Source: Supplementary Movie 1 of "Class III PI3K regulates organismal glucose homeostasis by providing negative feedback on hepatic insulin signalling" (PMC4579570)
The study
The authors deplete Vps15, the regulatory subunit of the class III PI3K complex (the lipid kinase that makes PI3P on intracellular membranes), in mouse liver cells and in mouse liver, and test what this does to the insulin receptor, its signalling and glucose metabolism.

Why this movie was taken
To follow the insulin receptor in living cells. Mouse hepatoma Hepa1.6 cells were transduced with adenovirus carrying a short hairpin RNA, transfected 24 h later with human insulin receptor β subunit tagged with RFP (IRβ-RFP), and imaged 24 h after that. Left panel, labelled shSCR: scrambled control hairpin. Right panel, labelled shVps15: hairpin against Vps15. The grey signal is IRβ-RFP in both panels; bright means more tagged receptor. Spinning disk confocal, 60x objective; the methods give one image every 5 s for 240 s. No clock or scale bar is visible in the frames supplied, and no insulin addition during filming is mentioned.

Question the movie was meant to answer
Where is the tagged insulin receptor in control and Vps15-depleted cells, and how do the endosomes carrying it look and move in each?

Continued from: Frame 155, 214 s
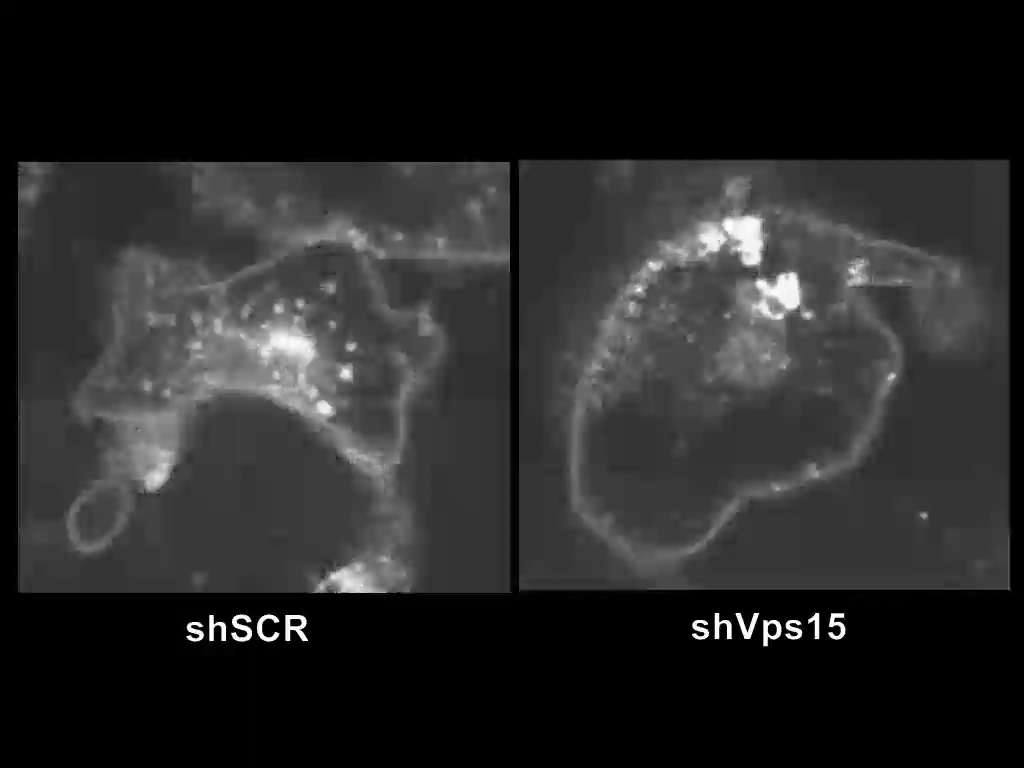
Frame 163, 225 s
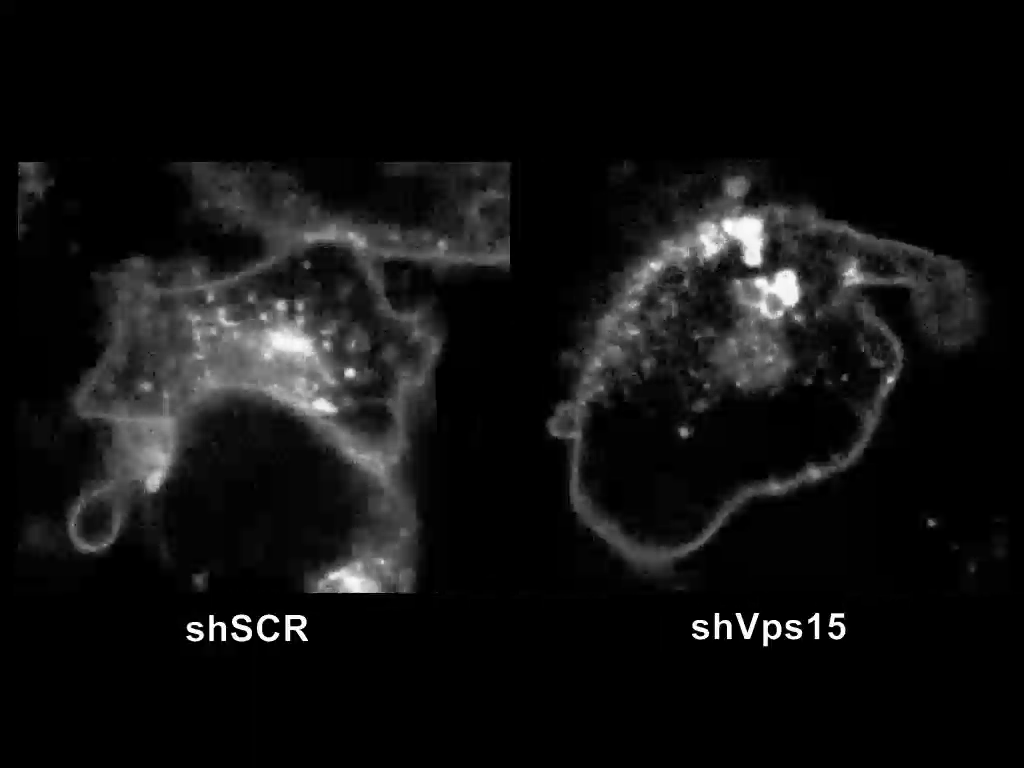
The Vps15-depleted cell pushes out another round outgrowth from its plasma membrane, about one bleb's width from where the first retracted. It starts as a small nub and within one imaging step becomes a larger receptor-rimmed sphere with a dimmer centre. This two-stage growth supports a bleb, probably driven by cytoplasmic pressure where membrane detaches from the actin cortex, and its return to the same stretch suggests that attachment is weak there. It still cannot be tied to depletion. The largest compartments stay anchored, and the inner cluster now resolves adjoining dark lumens still separated by bright boundaries, so these compartments remain unfused. The cleft puncta merge into a compact spot beside a thin line, while a punctum within the receptor-free area becomes distinct and then stays put. The much darker background may have unmasked it and the cytoplasmic speckle.

The control cell ends the pause under its upper membrane: that punctum disappears and others appear nearby, with no traceable path. The punctum at the concave margin becomes a streak, through movement, tubulation or neighbours lining up. The ring below tapers into the lower lobe and keeps shrinking, its dark interior now about a third of the greatest area. A loop or bleb joined to this cell and drawing back would do this.

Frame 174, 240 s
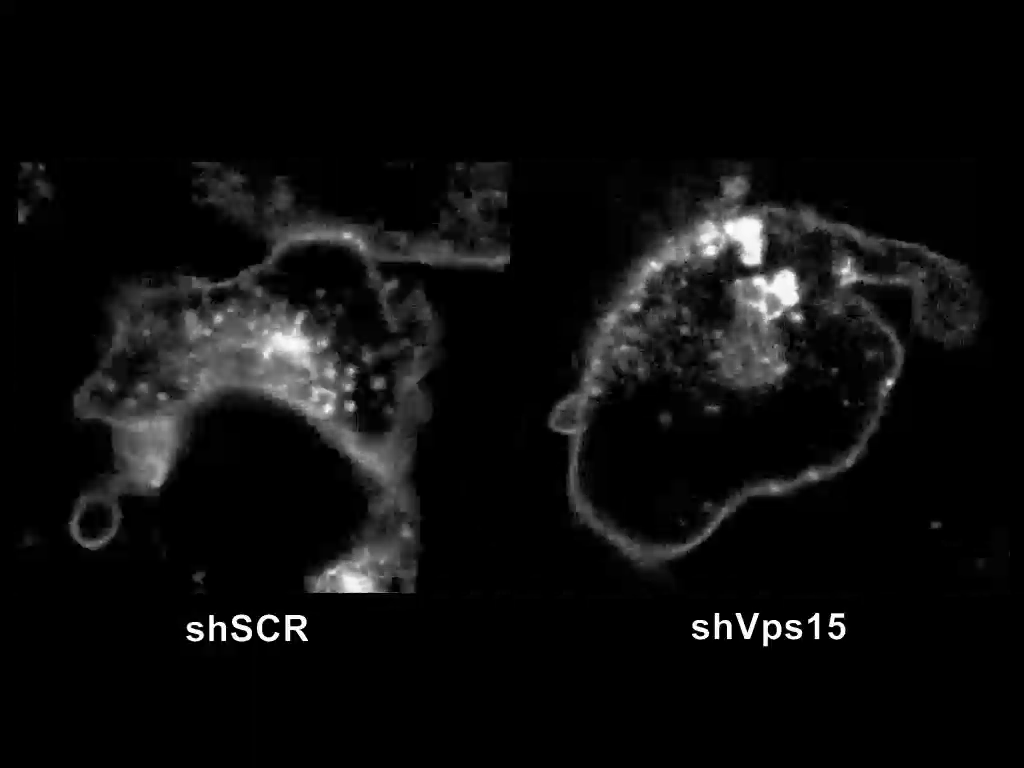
The control cell ends the movie with its receptor still spread among many small, mobile endosomes. The streak at the concave margin breaks into separate puncta, then a small ring-like group, favouring neighbours that had lined up over a tubule. Several round endosomes become distinct in the receptor-free zone and persist with small shifts, probably pausing between runs. The upper plasma membrane bows outward into a smooth dome, most clearly in the last step, perhaps by local protrusion. The ring below is now small and nearly circular, and a short neck still joins it to the lower lobe in the last image, which supports an outgrowth of this cell.

The Vps15-depleted cell keeps its largest compartments anchored to the end, with adjoining lumens unfused. In the outer cluster, two bright bodies are separable again inside the mass that had formed, so they had probably pressed together rather than fused. The bright punctum in the receptor-free area gives way to a dimmer one nearby, through movement or focus. The bleb becomes a broader-based lobe without retracting. Across four minutes, the contrast supports impaired endosome maturation with small-carrier movement retained, although one cell per condition cannot establish it.

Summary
Insulin receptor cycles between the plasma membrane and endosomes, which recycle it or send it for degradation. From other work, PI3P made by Vps34–Vps15 recruits proteins for endosome fusion and cargo sorting.

From 0 to 240 s, the control cell carried receptor at its surface and in many small endosomes around a central pool. Some paused for tens of seconds, as near the concave margin until about 58 s, while others regrouped between images, probably by motor transport, although focus changes contribute. Its surface also remodelled: a shoulder lobe grew by 58 s and turned ragged, a sheet spread from the opposite margin at 125 s and folded back, and a rod below the cell swelled into a receptor-lined ring that peaked near 187 s and then shrank.

The Vps15-depleted cell also carried surface receptor, but much of its internal receptor sat in two clusters of swollen compartments, some with a bright rim and dark lumen. The largest stayed anchored throughout; the smaller members of the outer cluster rearranged and touched, without clear fusion. Receptor at a membrane cleft opened from a punctum into a rounded rim between 74 and 100 s. A flank sheet withdrew by 74 s, and probable blebs appeared at 100 and 219 s.

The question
The movie answers this partly. Location and appearance are clear in the cells shown: both carry receptor at the surface, but control endosomes are small and scattered, whereas the Vps15-depleted cell concentrates receptor in swollen, clustered compartments (0, 94 and 240 s). The contrast in movement is clear for the large compartments. The pattern of the control's puncta correlates at only about 0.6 from one image to the next and 0.25 after 40 s, against 0.95 and 0.84 for the inner swollen cluster, which crept only about half a compartment's width in four minutes. Small puncta on the depleted cell's flank changed as fast as the control's (0.65 and 0.33), so their movement is probably retained, although noise and focus lower these values. Individual paths, speeds, recycling and degradation cannot be read. One cell per condition, overexpression, no endosome marker and changing display contrast leave cause and receptor amount unsettled.

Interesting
First, adjoining swollen compartments stay separated by bright boundaries from 0 to 240 s. They may be tethered but slow to fuse. Inhibiting Vps34 in other cells also gave enlarged, vacuolated Rab5 endosomes, yet these appeared to keep some fusion ability (PMC8946653), so four minutes without fusion does not show inability. I am confident the boundaries persist, much less about why. Imaging EEA1, Rab5, Rab7 and a PI3P probe, then re-expressing Vps15, would test this.

Second, the cleft receptor of the Vps15-depleted cell may show a compartment enlarging: a punctum paused from 47 to 74 s, a rim almost as wide as the anchored compartments by 100 s, then a bright cap that lasted to the end. A macropinocytic cup or membrane fold could look the same. Confidence is low to moderate; a fluid-phase dye, a surface-only label and z-stacks would separate these.

Third, both cells form rounded, receptor-lined outgrowths. On the depleted cell, one lasted about 40 s and another rose beside its site, as blebs from weak cortical attachment would (moderate confidence). The control ring swelled and shrank more slowly and stayed joined by a neck, so it may be an inflated tether (low confidence). Actin and membrane labels, myosin inhibition and counts across many cells would test their nature and any dependence on Vps15.

